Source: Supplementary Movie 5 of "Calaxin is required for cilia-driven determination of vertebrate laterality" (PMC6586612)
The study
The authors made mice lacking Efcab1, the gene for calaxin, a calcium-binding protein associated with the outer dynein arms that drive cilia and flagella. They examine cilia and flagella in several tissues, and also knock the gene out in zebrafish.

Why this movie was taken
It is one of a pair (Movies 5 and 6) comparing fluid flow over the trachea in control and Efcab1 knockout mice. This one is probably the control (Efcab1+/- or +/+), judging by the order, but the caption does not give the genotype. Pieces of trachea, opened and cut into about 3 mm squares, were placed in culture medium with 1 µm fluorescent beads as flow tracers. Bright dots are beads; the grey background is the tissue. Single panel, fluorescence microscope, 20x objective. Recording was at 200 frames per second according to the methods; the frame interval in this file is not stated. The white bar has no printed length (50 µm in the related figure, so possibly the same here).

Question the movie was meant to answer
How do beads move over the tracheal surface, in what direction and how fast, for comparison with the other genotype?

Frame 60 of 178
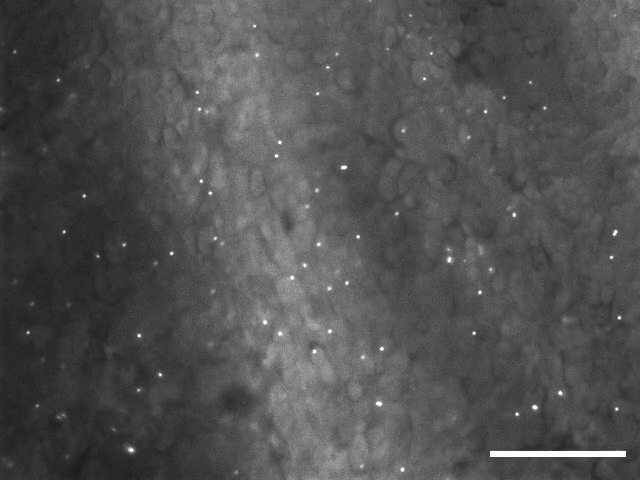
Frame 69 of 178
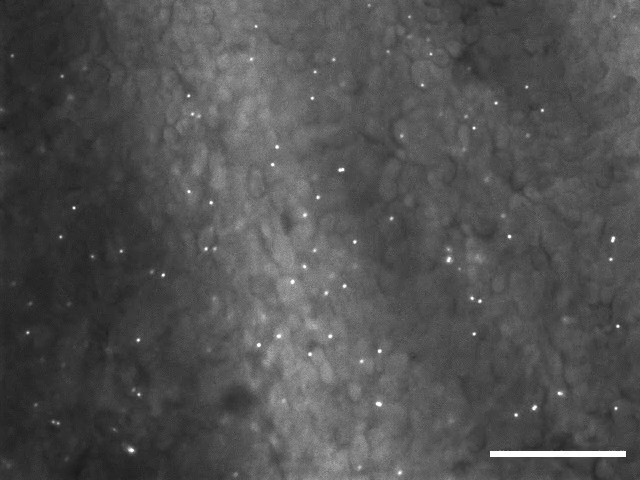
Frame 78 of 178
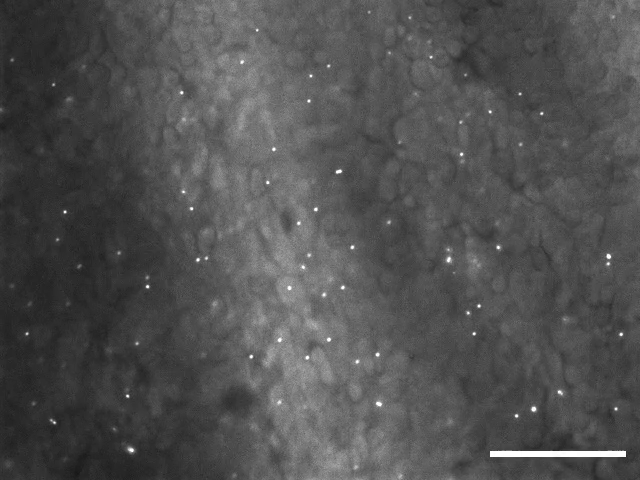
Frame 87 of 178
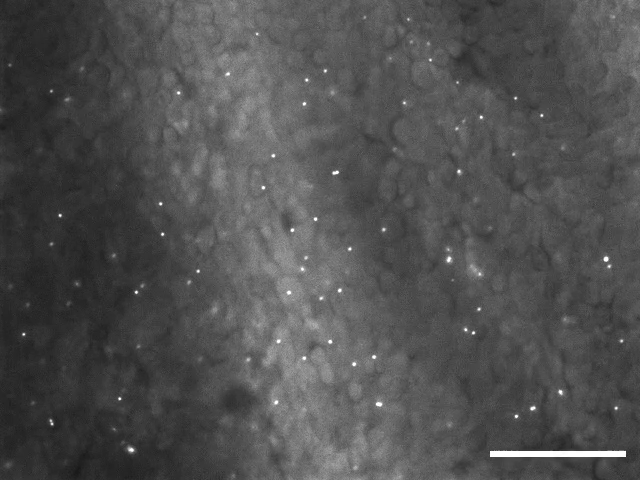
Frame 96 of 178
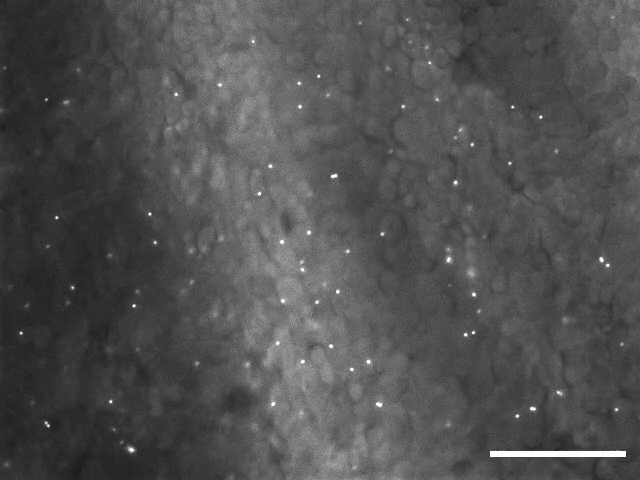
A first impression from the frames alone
Two beads about 50 frames apart retrace nearly the same path, at nearly the same pace and with the same change of focus. Seen: one bead curves past the dark oval around frames 69–96 and another around 121–147. By eye their paths agree to within about 1 µm over 12–13 µm (if the bar is 50 µm), both take about 26–27 frames, and both start blurred and sharpen near the same place. Inference: beneath the local pulses lies a time-stable, possibly three-dimensional streamline set by the tissue. This argues against transient eddies as the main source of heading differences here. The dark oval could be a pit, secretory cell or missing cell that steers flow, but both beads may simply have entered at the same place.

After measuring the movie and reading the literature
Two beads follow the same airway current
Two tracer beads about one second apart drift along nearly the same path and come into focus at the same place over mouse windpipe lining, as expected if the cilia-driven current there stays much the same for seconds; no special effect of the nearby dark spot was found.

First, the limits: no z-stack, cilia map or scan of the dark oval exists, so mechanism and depth are untested, and the test for time-varying flow detects only large changes.

Cilia on the windpipe lining push fluid across the tissue. The first reader noticed two beads, about 50 frames apart, taking the same curved route past a dark oval.

Tracking confirms it. The second bead follows 51-54 frames behind along 21-22 µm, mostly within 0.1-1.1 µm. In the reader's windows they travel 12.5 and 12.2 µm, and both sharpen at the same positions. Their pace differs in detail. They are separate beads, without duplicated frames or drift.

The pair is ordinary for this movie. Both crossed the entry gate 0.6 px from its centre. Of 22 pairs that entered within 4 px at different times, 14 were still within 4 px after 32 px, 2 were more than 8 px apart; 9 matched transit time within 10%, and 17 had the same sign of focus change. Transit and focus repeat better than in shuffled pairs, and focus still repeats without the oval tracks.

Is the flow steady? Heading differences between nearby beads are about 17 degrees whether they are 12 or 178 frames apart, and 24 degrees far apart. That favours a pattern set by place. But the interval is about plus or minus 9 degrees, injected changes of 15 degrees would be missed, and the closest nearly simultaneous windows agree better (9 degrees, n=15). So steady flow is the best explanation for Movie 5 (about 80%), while moderate transient changes remain possible.

Movie 6, presumably the knockout, repeats the focus change (7 of 8 pairs), but only 3 of 8 pairs stay within 4 px and 1 of 8 matches transit within 10%. Path and pace are not established there.

The oval shows no special steering: 3 tracks near it bend by 27, 15 and 4 degrees; the typical track bends 22 degrees somewhere. A sharp bead 8 px from the blurred pair at the gate suggests real differences in bead height, but a descending streamline is inference.

The source paper's Fig. 3c +/- panel matches a crop of this movie and plots beads beside the oval without discussing them. It implies a 50 µm bar and about 20 ms per frame. Steady ciliary flow is known from frog tissue, the nearest paper opened; coordinated tracheal bead paths are known too. The finding is real and expected.

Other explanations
1. Same entry point only: true (0.6 px) but complementary, since same entry gives same path only if flow is similar one second later. About 85% as the reason this pair looks striking.
2. Moderate transient flow changes contribute materially to heading differences: about 30%, may coexist. For: 9 versus 13-18 degrees in the closest windows. Against: no growth from 12 to 178 frames. Changes up to about 15 degrees cannot be excluded. As the main cause: about 10%.
3. Dark oval steers flow: about 8%. Maximum bends of the 3 tracks near it: 27, 15 and 4 degrees; per-track maximum-bend median 22 degrees over 121 tracks. The 27-degree bend is at the 91st percentile of windows, so a small effect is possible.
4. Tissue tilt or focus drift makes the sharpening: focus drift unlikely (same place, 52 frames apart); tilt alone unlikely at the gate because a bead 8 px away was sharp there, but tilt may contribute.
5. Artefact (duplicate frames, drift, same bead twice): about 1%.
6. Chance: under 3% for the Movie 5 transit and focus repeat; the pair was picked by eye.

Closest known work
Nearest: PMC7616087 (passages opened), Xenopus multiciliated tissue: pulsatility below 10% of the mean, 'so we treat the flow as steady'. Same: steady ciliary flow. Differs: frog, averaged PIV, no retraced beads.
PMC8008965 (passages opened): wild-type mouse trachea, beads well coordinated with path close to net displacement. Same tissue and assay; no time-gap test in passages read.
PMC11870595 (passages opened): curved local microflows in brain ventricle attributed to domains of ciliary motion. Different tissue.
PMC5510807 (passages opened): beads near nasal cilia, steady shear component; straight tracks only.
PMC2654158 (passages opened): mouse trachea particle speed.
PMC12779159 (keyword search, no match).
Left as new: only the bead-by-bead repeat of path and focus in this one control movie, an expected case.

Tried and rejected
Not possible here: z-stack, SEM of the same oval, cilia direction map. Oval steering by bend angle: not exceptional. Funnelling: pairs entering 8-15 px apart leave about 11 px apart, no funnel. Splice, duplicates, drift: negative. Time-variation test with injected fields: adequate only for large changes, so the earlier stronger wording against eddies was narrowed. Normalised velocity variance at under 5 px is noisy and non-monotonic (0.65, 0.96, 0.32, 0.53), not relied on. Free diffusion at an assumed 0.43 µm²/s would spread beads by about 1 µm in 1 s, so a 1 µm match cannot show finer structure (inference).

